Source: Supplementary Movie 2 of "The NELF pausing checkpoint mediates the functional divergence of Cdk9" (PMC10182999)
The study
The authors ask how the pausing factor NELF and the kinase Cdk9 act on RNA polymerase II (Pol II) early in transcription, using sequencing in Drosophila S2 cells and live imaging of dissected third-instar larval salivary glands, whose nuclei hold giant polytene chromosomes.

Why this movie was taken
It is one of four conditions, Luciferase RNAi (control knockdown) plus 500 nM Flavopiridol, a Cdk9 inhibitor, for at least 15 min. LacI-mCherry (apparently magenta) marks LacO repeats beside a single uninduced Hsp70 transgene. The Pol II subunit Rpb9 carries photoactivatable GFP (apparently green), dark until activated. A two-photon laser activates it only at the locus for about 2-3 s; time 0 is just after activation. Frames are probably maximum projections of confocal z-stacks, one every 15 s; the printed clock runs from -15 to 450 s. Scale bar 5 µm.

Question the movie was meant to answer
What happens over time to the photoactivated Pol II signal at the marked locus in control-knockdown glands treated with the inhibitor?

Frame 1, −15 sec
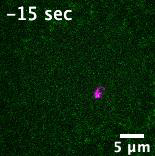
The nucleus filmed here belongs to a larval salivary gland cell, where roughly a thousand DNA copies lie aligned in each polytene chromosome, so a single Hsp70 transgene presents many matching promoters side by side. LacI-mCherry bound to the neighbouring LacO repeats marks that locus as one compact spot about 2 µm across.

From other work, uninduced Hsp70 is a classic paused gene: Pol II initiates, makes a short RNA some 20-60 nucleotides long, and is held there by NELF and DSIF. Cdk9, in P-TEFb, normally frees it by phosphorylating NELF, DSIF and Pol II itself. Flavopiridol should close that route, leaving a paused polymerase to stay put or to terminate and fall off.

The coming pulse will tag only the Pol II at the locus at that moment. Tagged molecules that leave will dilute into the nucleoplasm and be replaced by dark ones, so the decay of signal will report residence time, not total occupancy.

For now Rpb9-paGFP is still dark: the locus shows no GFP above the faint, grainy background. That is the baseline, and it says nothing about whether Pol II is present; paused polymerase is probably already there, unseen.

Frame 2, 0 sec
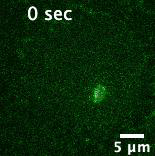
Pol II was already at the locus, with Cdk9 inhibited and without heat shock. The two-photon pulse has switched on Rpb9-paGFP there, and a patch about 3-4 µm across now stands out around the LacI-mCherry mark. The signal reports conversion of polymerase already present, not a burst of recruitment.

Free Pol II in the activated volume was lit too and is already spreading: a weak haze of Rpb9-paGFP reaches several µm into the surrounding nucleoplasm, which is slightly brighter than before the pulse. What remains concentrated is therefore probably enriched for polymerase held on chromatin, most plausibly paused on the aligned Hsp70 promoters, with some free Pol II still leaving. The patch is broader than the LacI spot, so polymerase on flanking chromatin may contribute.

LacI is still bound in the same place, but its mCherry signal has dropped in one step to about a third of its level before the pulse. Bleaching by the pulse is likelier than LacI release. This frame sets the starting level and does not yet reveal how long Pol II stays.

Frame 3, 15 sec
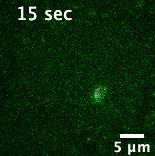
Most of the photoactivated Pol II is still at the locus after 15 seconds, although about 14% has already gone. The Rpb9-paGFP patch keeps its place, and the loss is greater in its rim (about 17%) than over the LacI core (about 6%). The haze in the nucleoplasm within 3-6 µm is also subsiding. That is what free polymerase diffusing out of the activated volume and diluting into a large nucleus should do, so much of this first loss is probably unbound Pol II.

The large share that stays is too long-lived for free diffusion and is probably engaged with chromatin. With Cdk9 inhibited, the simplest reading is Pol II held in the paused state on Hsp70. Repeated release and rebinding among the many aligned promoters could look the same, and 15 seconds is too short to rule out slow termination.

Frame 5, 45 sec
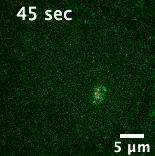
About 70% of the tagged Pol II is still holding on at the locus 45 seconds after activation, so a clear minority has left. The Rpb9-paGFP patch keeps its place but has thinned, more in its rim than over the LacI core. Most of the loss since 15 seconds came by 30 seconds, and the haze in the nearby nucleoplasm has largely cleared too, so departure of free or very briefly bound polymerase probably explains much of it.

Some of the loss may also be polymerase terminating early and diffusing away, since inhibited Cdk9 should allow little release into elongation; GFP bleaching by repeated imaging could add to it. LacI-mCherry has stayed steady since the pulse, so the locus has not left the imaged volume. The fraction that remains has outlasted free diffusion by far, which strengthens the case for stable pausing, although local rebinding is still possible.

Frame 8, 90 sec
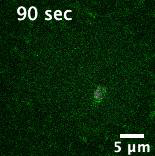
Pol II keeps leaving the locus, now more slowly: a little over half of the tagged population, about 55-60%, is still there 90 seconds after activation. The Rpb9-paGFP patch holds its place while its bright speckles fade. The loss is gradual, with no abrupt step, and slower than in the first 30 seconds, as expected once free polymerase has cleared and chromatin-bound molecules dominate the signal.

From other work, paused Pol II on Drosophila Hsp70 is stable, and paused polymerase typically has a half-life of several minutes (PMC4001325). The loss here is somewhat quicker than that, although the early free fraction and any GFP bleaching both speed the apparent decay. With Cdk9 blocked, molecules that do leave are probably terminating near the promoter rather than elongating. LacI-mCherry has not faded over this interval, so the falling Rpb9-paGFP signal is not due to loss of the locus from focus.

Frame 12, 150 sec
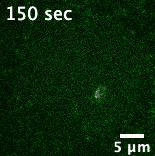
Tagged Pol II keeps draining from the locus, and a little under half of it remains 150 seconds after activation. The Rpb9-paGFP patch has dimmed most in the fringe around the LacI-mCherry core: over the last 45 seconds the fringe has held about 40% of its own starting signal, and the core about 60%.

Because each region is compared with its own start, the fringe did not merely begin weaker. It probably holds more polymerase that stays only briefly, either free molecules caught by the pulse or Pol II on flanking chromatin, while the core holds more polymerase paused on Hsp70. The loss is gradual, as expected if paused molecules terminate one by one at random, with Cdk9 inhibition leaving little route into elongation. The movie cannot show termination directly, and bleaching may still contribute, though bleaching alone should not favour the fringe. LacI-mCherry stays steady in the same place.

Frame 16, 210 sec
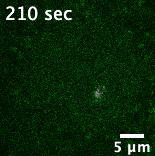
A persistent share of the tagged Pol II, about 40%, is still at the locus at 210 seconds. That is somewhat less than the 46-48% around 150 seconds; since 165 seconds the Rpb9-paGFP level has been nearly flat within the frame-to-frame scatter, so polymerase is now leaving slowly.

A residence of minutes fits Pol II held paused on Hsp70 with Cdk9 blocked, occasionally lost through what is probably early termination. The decline has slowed since the first minute, which could mean that a free or briefly bound fraction left first and a longer-lived one remains; a simple exponential also flattens as fewer tagged molecules remain. Rebinding at neighbouring promoters could prolong the signal too. The dimming so far does not show promoters emptying, because untagged polymerase could be refilling them unseen.

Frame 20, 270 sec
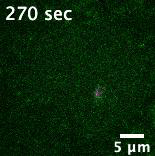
Tagged Pol II at the locus has dwindled further, and about a third of it is still there four and a half minutes after activation. Rpb9-paGFP averaged about 35% of its starting level over the last minute and is near 30% now, with the core retaining relatively more than the fringe. This is a continued slow loss, not a new phase.

The LacI spot has kept its place and its brightness, so the locus has not drifted away and the GFP decline is polymerase departure, GFP bleaching or both. A tail this long fits Pol II held paused with Cdk9 blocked and lost molecule by molecule, probably through early termination. The nucleoplasm within a few µm of the locus remains very slightly brighter than before the pulse, consistent with tagged molecules now roaming the nucleus, but the rise is too small to trace where any released polymerase went.

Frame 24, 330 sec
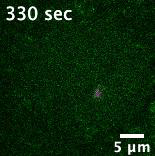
Tagged Pol II is still draining slowly from the locus: about a quarter of the starting signal remains at 330 seconds. Rpb9-paGFP has fallen by roughly 7% of its starting level per minute since 210 seconds, small beside the frame-to-frame scatter but consistent over the two minutes, while LacI-mCherry has held steady.

This turnover also bears on the polymerase tagged at time zero. The gland had been in Flavopiridol for at least 15 minutes, so if residence lasts only minutes, many of those molecules probably arrived after Cdk9 was inhibited. Initiation and pausing would then continue without Cdk9 activity while release stays blocked, though the movie does not show arrivals; in human cells Cdk9 inhibition lowers the initiation frequency and lengthens the pause (PMC5669633). The lack of visible spreading cannot exclude elongation, because Hsp70 is only a few kilobases long, too short to resolve here.

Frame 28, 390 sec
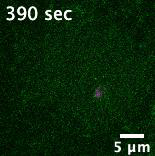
Pol II at the locus continues its slow decline: about a fifth of the tagged population remains at 390 seconds, down from a little over a quarter around 300-330 seconds. The Rpb9-paGFP signal is faint in any single frame, but averaged over the patch it still stands well above the surrounding nucleoplasm. The slightly weaker patch at 390 seconds lies within the scatter of this gradual loss, not a separate step.

LacI staying compact, steady and in place shows that the locus is still in view, so the low GFP reflects polymerase departure, bleaching or both. The control knockdown should leave NELF in place, so the longest-lived molecules are probably Pol II that NELF and DSIF still hold at the pause while Cdk9 cannot release them. This movie alone cannot show NELF's contribution; that needs the NELF-depleted glands for comparison.

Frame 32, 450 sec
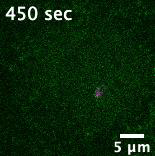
By the end of the movie, the locus has lost about four fifths of its tagged Pol II gradually, and a remnant of roughly 20% persists at 450 seconds. Nothing changed clearly in this last minute: Rpb9-paGFP stays low over the LacI-mCherry core, and any further loss is within the scatter between frames.

Over the whole record, a minor part of the signal left within the first half minute, probably including free Pol II, and the rest over minutes, far too slowly for free diffusion, which fits polymerase engaged in the pause. Yet Flavopiridol did not freeze it there. If bleaching is small, molecules must still leave while release into elongation is largely blocked, most plausibly through early termination, though incomplete Cdk9 inhibition could allow some escape.

Whether the inhibitor changes the stay, and whether NELF is needed for it, can be judged only against untreated and NELF-depleted glands, with many nuclei imaged in the same way.

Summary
At an uninduced Hsp70 gene, Pol II is known from other work to initiate and then pause under NELF and DSIF until Cdk9 frees it. Here Cdk9 is inhibited and NELF should be intact, so polymerase should either stay paused or terminate.

At −15 s LacI-mCherry marks the locus while Rpb9-paGFP is still dark. The pulse then tags polymerase already present, in a patch about 3-4 µm across at 0 s, with a weak haze of free Pol II around it. About 28% of the patch signal is gone by 30-45 s as the haze clears, so part of this loss is probably unbound polymerase. The rest leaves over minutes: roughly 55-60% remains at 90 s, 46% at 150 s, 40% at 210 s, 30% at 270 s, a quarter at 330 s and about a fifth from 390 s to the end. The fringe loses its share sooner than the LacI core. LacI stays in place and steady after the pulse, so drift of the locus does not explain the loss. Slow termination with dark replacement is the likeliest reading; bleaching probably adds some loss.

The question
After activation, tagged Pol II stays concentrated at the locus and declines without an abrupt step, faster in the first half minute than later, to about half by roughly two minutes and about a fifth by 450 s.

The movie answers the descriptive question clearly but the kinetic one only partly. These are displayed brightnesses from one nucleus, and the bleaching rate is unmeasured, so the half-time is not a pause lifetime. The curve fits a single exponential less well than one with a slower tail, but that tail is not proof of a separate stable class. The movie shows neither termination nor pausing directly. In the companion movie without inhibitor, the nucleus lost only a few percent in its first 45 s, so if imaging was the same, bleaching explains little of the early loss here. That nucleus is partly clipped by the display, which hides some early loss. Its half-time of about three to four minutes is longer, so this pair does not show Flavopiridol lengthening the stay. The inhibitor's effect and NELF's role need many nuclei in all four conditions.

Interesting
First, the tagged patch extends beyond the LacI spot. On the side where it is brightest, LacI itself has a fainter lobe, so that offset partly follows the LacO chromatin. Elsewhere the patch exceeds LacI, and this fringe fades faster than the core. It could be flanking genes with briefer polymerase residence or free Pol II caught in the activated volume. I am fairly sure of the faster fading, not its cause. Activating a LacO site lacking Hsp70 would test it.

Second, LacI-mCherry falls to 34-40% of its pre-pulse level in one step at the pulse, then does not recover over 450 s. The companion movies show a similar step. If the pulse bleached it, LacI at this site may exchange slowly, but a small free pool or a different display setting for the first frame could mislead. Confidence is low to moderate; single-channel mCherry FRAP would test it.

Third, tagged polymerase is retained after at least 15 minutes in inhibitor yet leaves over minutes. This suggests that initiation continues and refills the pause without Cdk9, perhaps at a reduced rate, as in human cells, where Cdk9 inhibition lowers initiation (PMC5669633). I am moderately confident; reactivating the locus late would show refilling, and adding triptolide to block initiation should prevent it.

